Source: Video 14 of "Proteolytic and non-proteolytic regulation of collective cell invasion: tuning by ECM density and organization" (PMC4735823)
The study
The authors combine a computer model of cells moving through a fibre network with experiments on MCF-7 human breast cancer cells, asking how cell-cell adhesion, matrix-degrading enzymes and matrix density and organization affect invasion by single cells and by groups.

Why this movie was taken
It belongs to the experimental part. MCF-7 cells were plated on collagen-coated glass, covered with a 3D collagen I gel to make a sandwich, and incubated for 24 h before imaging. Two plating densities were used, the lower to favour single cells and the higher to favour groups; this is most likely the higher one (25,000 cells per square cm), but the file does not say so. Gel density (0.5, 1 or 2 mg/ml) and any drug treatment are not stated for this file. Single panel, inverted phase contrast, 20× magnification, no fluorescent marker. The methods give one image every 20 min for 12 h, but 73 frames do not match this, so the true interval is uncertain. No clock or scale bar is visible.

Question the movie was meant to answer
How do the cells, alone or in contact with others, behave under the collagen layer over time, and do they change position?

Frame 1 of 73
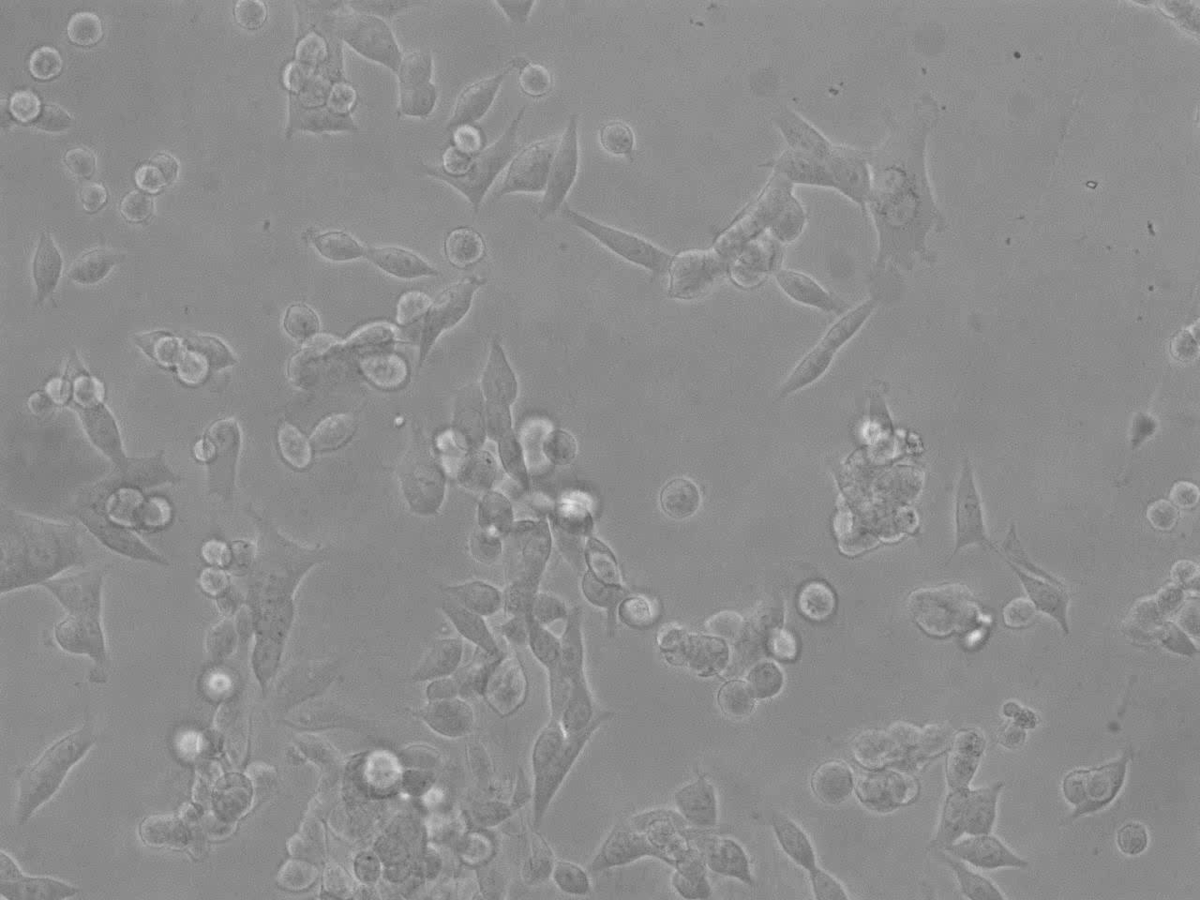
MCF-7 cells are breast carcinoma cells that have kept much of their epithelial character: in other work they express E-cadherin, which couples neighbours through the actin cytoskeleton, and are weakly invasive. Here they sit between collagen-coated glass and a collagen I gel, so integrins can grip matrix below and above. To change position, a cell must protrude, pull and release, while fibres or neighbours hold it back; matrix proteases could open space. The movie asks which of these ties wins, in single cells and in groups.

After 24 h in the sandwich, the population is already mixed. Many cells have attached and polarized into spindles with tapered ends, and a few have spread broad and thin, as the large cell with a visible nucleus beside the upper chain has. Others remain round and bright-edged, so they are weakly attached, entering mitosis or dying; one frame cannot separate these. Some lie out of focus above their neighbours, so the groups are partly stacked. Most cells touch others, in pairs, end-to-end chains and compact clumps, which fits cadherin adhesion and probably the higher plating density. The grainy, knobbly clump on the sparser side may contain dying cells. The collagen fibres are not resolved, and motion cannot yet be judged.

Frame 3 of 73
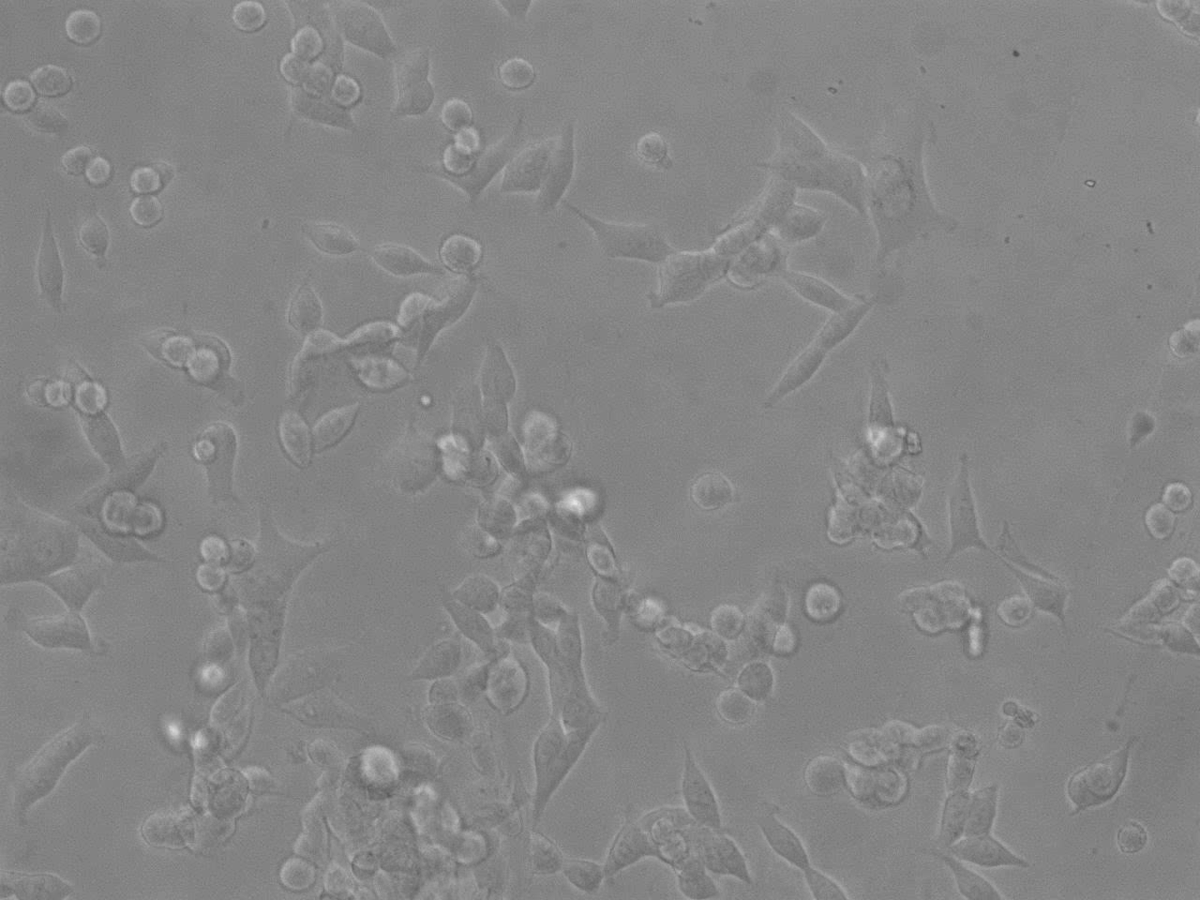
The cells are remodelling their shape and grip much faster than they are travelling. A spindle at the upper edge of the field rounds up by the next frame, and one of the left-hand pair shortens into a rounded cell with a small tail. Meanwhile a round cell beside the curved chain becomes a tapered one. Rounding therefore looks partly like a reversible state of adhesion: actomyosin tension probably pulls cells in when contacts release, although mitotic entry remains possible for any one of them.

Group members also protrude while staying joined. A cell at the lower cluster steadily extends a long tip outward, and two chain neighbours change shape without parting, suggesting that cadherin contacts hold while their matrix contacts turn over. The knobbly clump now bears pointed edges, so at least some of its cells are probably alive, which weakens the dying-cell reading. Two isolated round cells shift by about a cell diameter, in the same direction, but other round cells do not share that shift, so uniform field drift cannot explain it; weak anchorage or active crawling could.

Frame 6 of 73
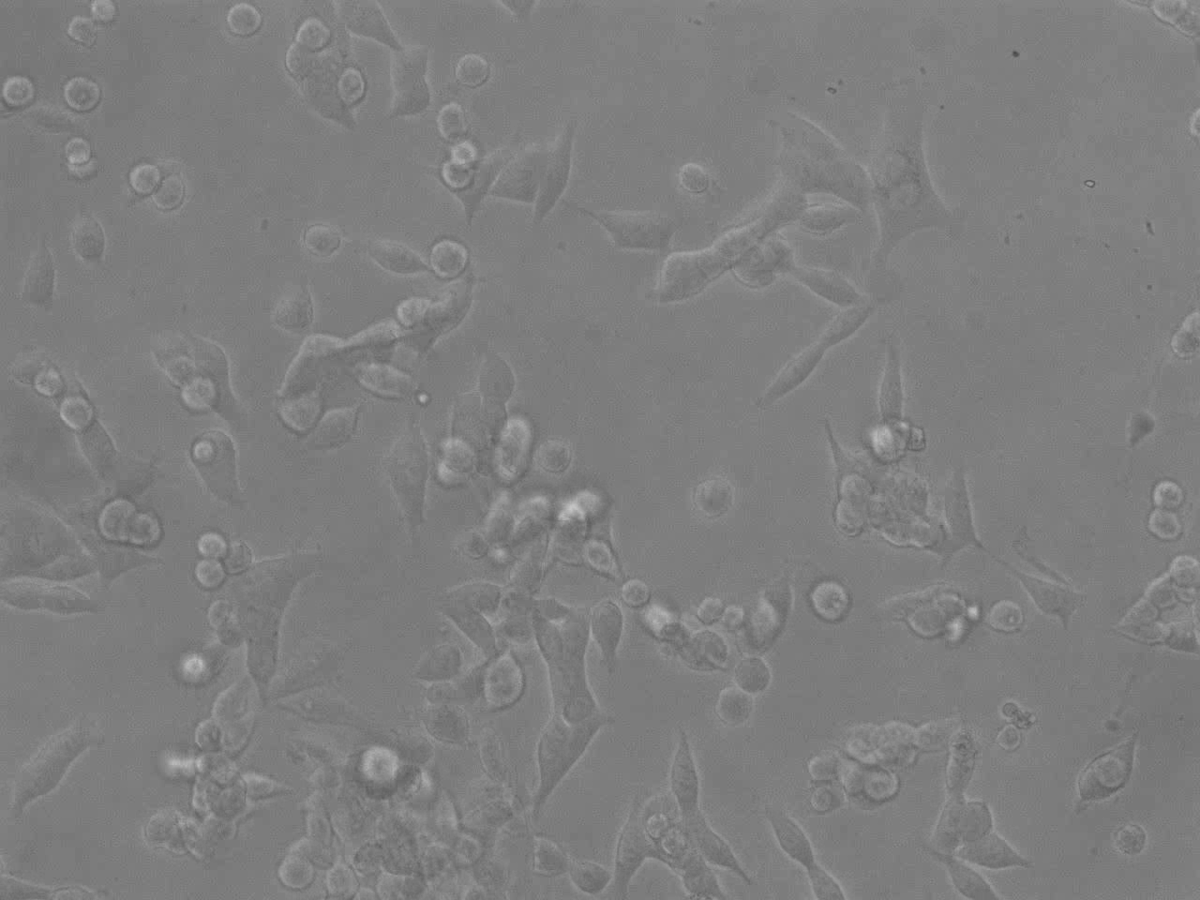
Proliferation is now adding to the remodelling, and single rounded cells are proving more mobile than groups. A round cell at the end of the lower-right clump becomes two smaller touching ones, and later so do a round cell beside the central string and one near the upper corner. Paired daughters of reduced size suggest mitosis under the gel, although chromosomes are not resolved and overlapping cells could mimic it. Mitotic rounding therefore probably explains some round cells, alongside the reversible adhesion loss I favoured earlier.

Two isolated round cells travel steadily by about a cell diameter in opposite directions. That rules out shared drift and favours active crawling with weak, quickly renewed grip.

At the central cluster's edge, a spread cell draws out into a spindle and opens a gap from its neighbours, so cadherin contacts can yield to traction. The knobbly clump extends a long protrusion without moving, and the upper chain stays largely in place, as if mutual adhesion restrains its members.

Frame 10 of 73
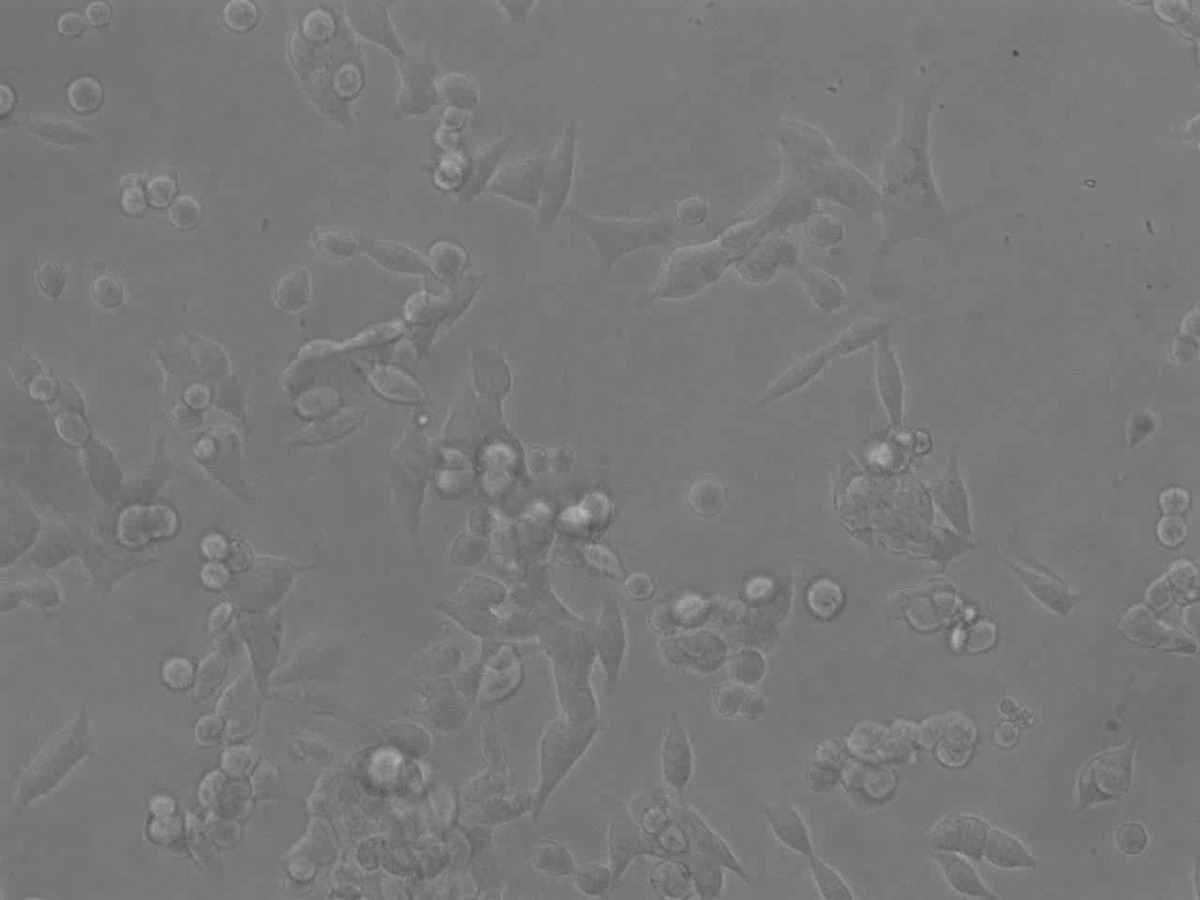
Cells are now exchanging partners: contacts form and break while most groups stay put. Near the upper left corner, a round pair travels together by more than a cell diameter and joins another pair, so loosely anchored cells can move without separating; this qualifies my contrast between mobile singles and static groups. The upper chain loses its link to the spindle pair, which instead meets the spindle rising from the knobbly clump. An elongated cell bridging the lower-right clump and the cells beneath it lets go of those cells within a frame and rounds against the clump, while the cells it left draw together. Cadherin junctions probably hold until traction or contraction exceeds them, then re-form with whichever cell is touched.

Division continues: the isolated round cell beside the central cluster becomes two smaller touching cells in one frame step, and a taller cell next to it pinches into two lobes, probably also dividing. The knobbly clump withdraws its long side protrusion without advancing, so that probe probably did not secure enough grip to pull the group through the matrix; its opposite edge meanwhile stays joined to a neighbouring spindle.

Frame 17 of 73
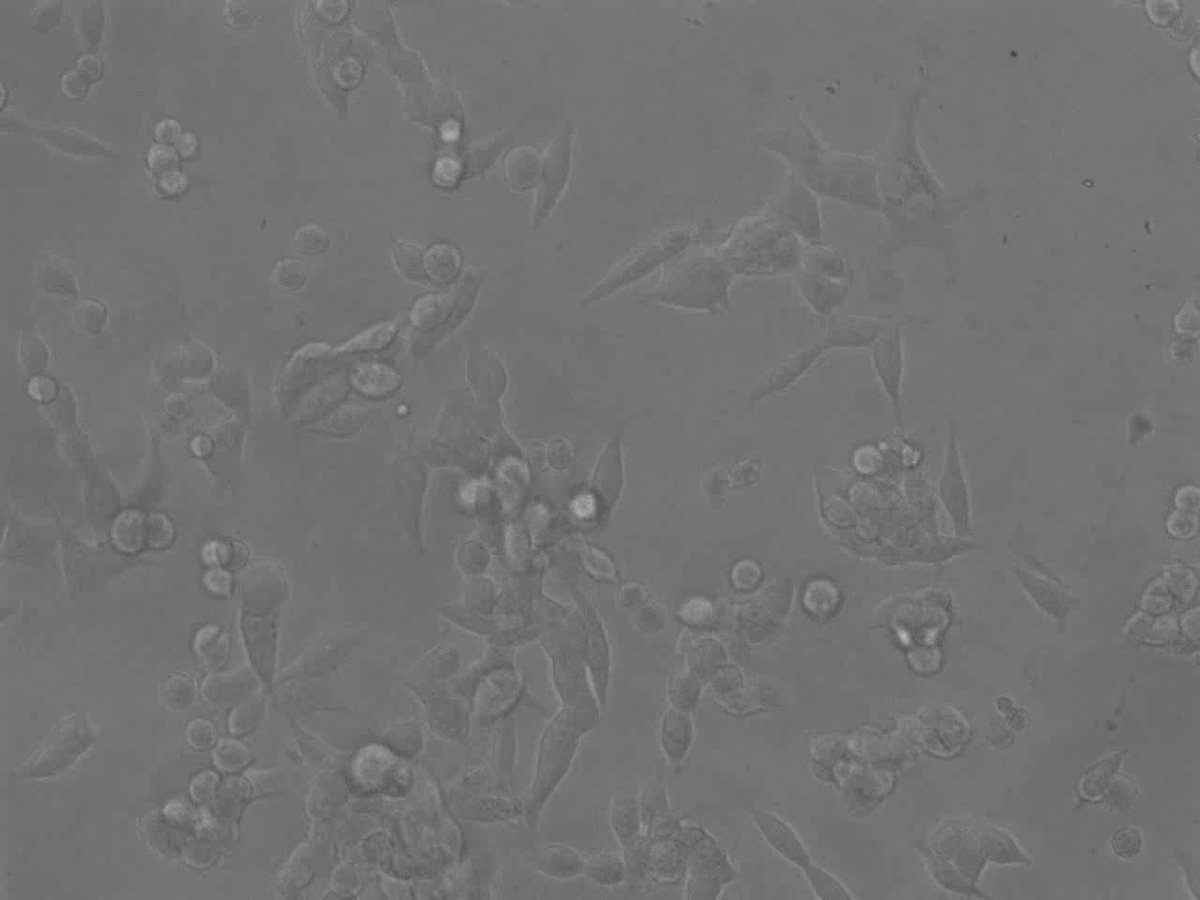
Group contacts are now being rebuilt mainly by cells at the edges, while the group cores stay put. A spindle below the lower-right cell group rounds up within a frame, moves toward it, then tapers again as neighbours extend to meet it, leaving a short chain. It probably released its matrix grip, contracted and regained traction, then formed a cadherin contact on meeting the group. Similarly, a spindle beside the curved string rounds and tucks against it, while another member leaves and rounds nearby. Rounding can therefore precede either joining or loss of a partner.

The upper chain loses its bridge to the spindles on its left; the bridging cell stays with the chain and lies beside it. At the central cluster's edge, a cell gradually extends outward as a spindle without leaving.

The lone round cell right of the central cluster flattens into a faint angular shape, then becomes two small irregular lumps. Failed spreading with fragmentation is possible, but so is division; the contrast cannot decide.

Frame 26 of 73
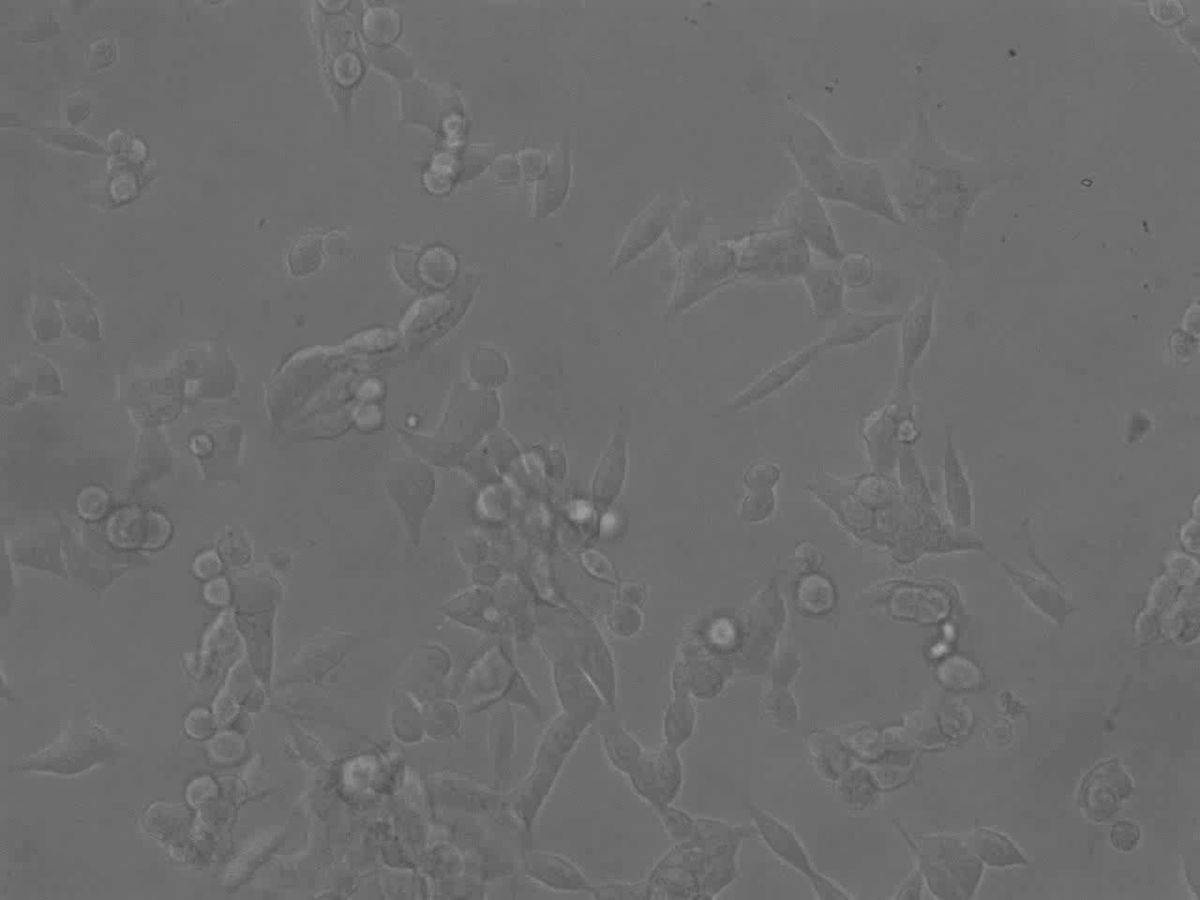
Chain ends are now linking neighbouring groups, while division continues inside groups. Cells below the lower-right group elongate until their tips reach the central string, making a V-shaped bridge whose older parts barely shift. Protrusion and traction probably bring the cells together, and cadherin adhesion could then hold them. The four-cell cluster at the upper left instead travels about a cell diameter as a unit and meets a spindle's tip, so a weakly anchored group can also move to find a partner.

Contacts are lost too: the left-hand string breaks up into separate small groups, and gaps open between members of the upper chain, which stays in place.

The swollen cell in the curved chain rounds fully, then becomes two equal touching cells while its neighbours stay joined, strong evidence of mitosis within a group. The two irregular lumps right of the central cluster now look smooth and intact, so division or recovery fits better than the fragmentation I suggested.

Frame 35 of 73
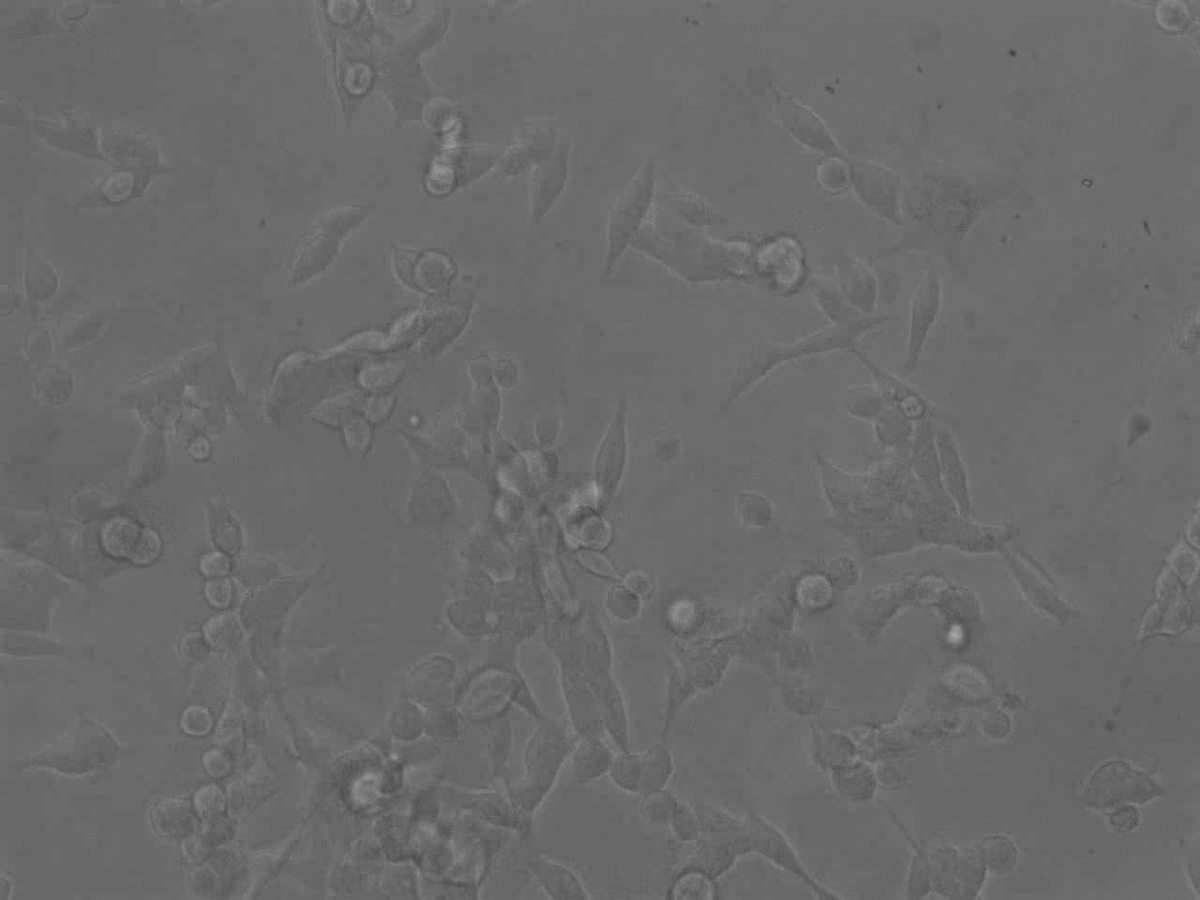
Cells that were rounded are now regaining grip, and some partners separate instead of staying joined. The two lumps right of the central cluster flatten, one tapers, and they move roughly three cell diameters apart, so they are living cells, probably daughters; fragmentation can be dropped. Contact between MCF-7 cells is evidently not permanent when traction pulls them in different directions.

Respreading also reaches groups. The compact four-cell cluster at the upper left opens into elongated cells around one still-round member, and a nearby touching pair draws out together into a spindle-like shape. The knobbly clump loses most of its bright lobes and becomes a flatter, smoother sheet continuous with neighbouring spindles, its outline now covering about twice its starting area, while its core stays in place. Integrin adhesion and actin assembly probably drive this.

Within the upper chain, a spread cell first rounds, then becomes bright touching lobes still attached on one side, which fits mitosis within a group.

The V-shaped bridge survives by remodelling: two long cells extend downward while cells at its base shorten into a beaded crosslink between the strands. Contraction probably shortens these cells while cadherin contacts carry the tension.

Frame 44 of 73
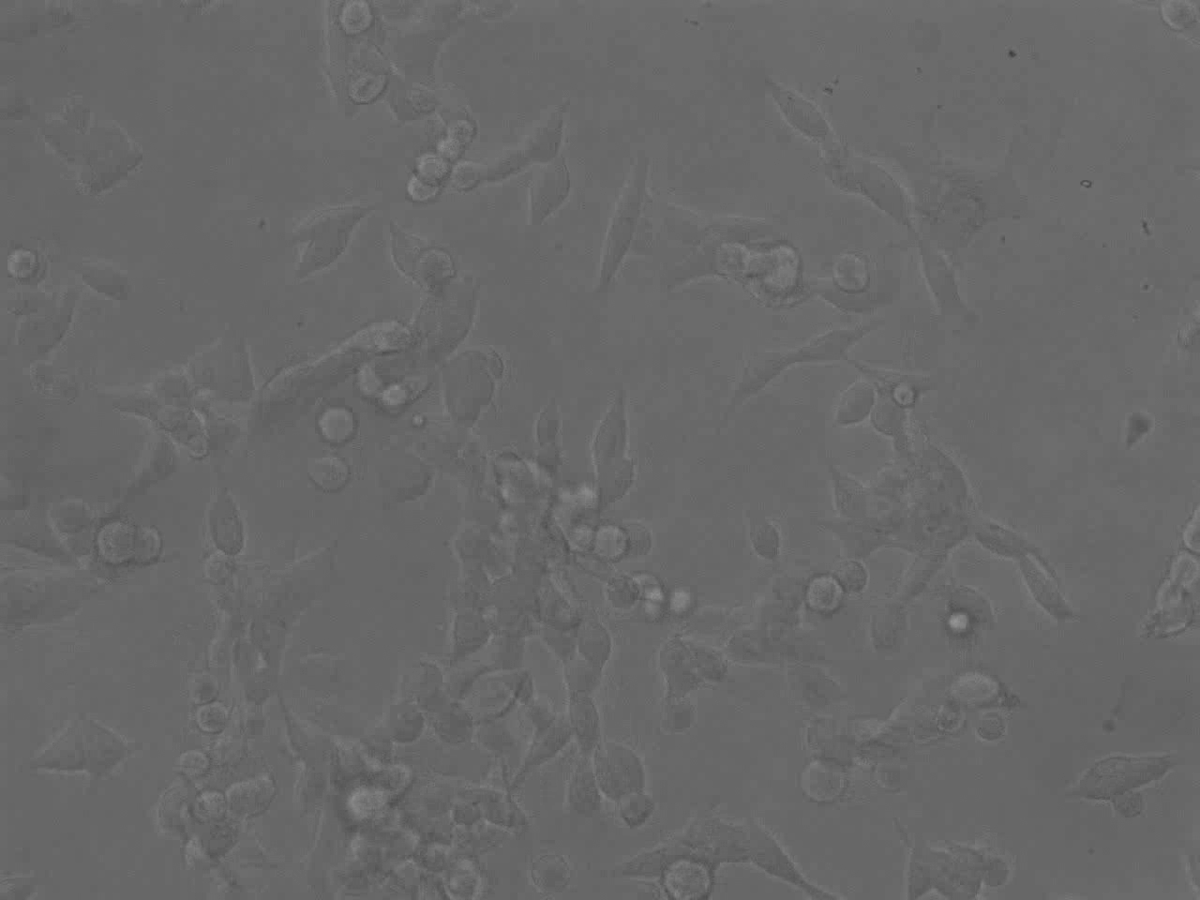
The V-shaped bridge fails, so the cell contacts I proposed were carrying tension did not hold. Early in this interval its link to the lower-right group is lost; the cells at its base then withdraw toward the central string and broaden, leaving gaps to both neighbouring groups. Contraction probably outpulled the cadherin junctions or the matrix grip at that end.

Division again accompanies separation. Beneath the curved chain, one cell rounds up, stays round for a few frames and becomes two touching lobes. Beside it, a spread cell and the spindle extending from it both round within one frame and come free of the chain; pre-mitotic rounding or plain loss of grip could explain each. The long-rounded cell right of the central cluster also becomes two lobes, most likely daughters, and one of the two daughters that had separated earlier moves back to the cluster's edge.

New ties form elsewhere. At the upper right, a round cell becomes two small touching lobes, probably dividing, which flatten between two spindles as another spindle moves up beside the broad cell, completing an end-to-end chain. The arched group opens: its left half parts from its right and swings up to the underside of the knobbly clump, joined to it by an elongated cell, while the clump's core stays put.

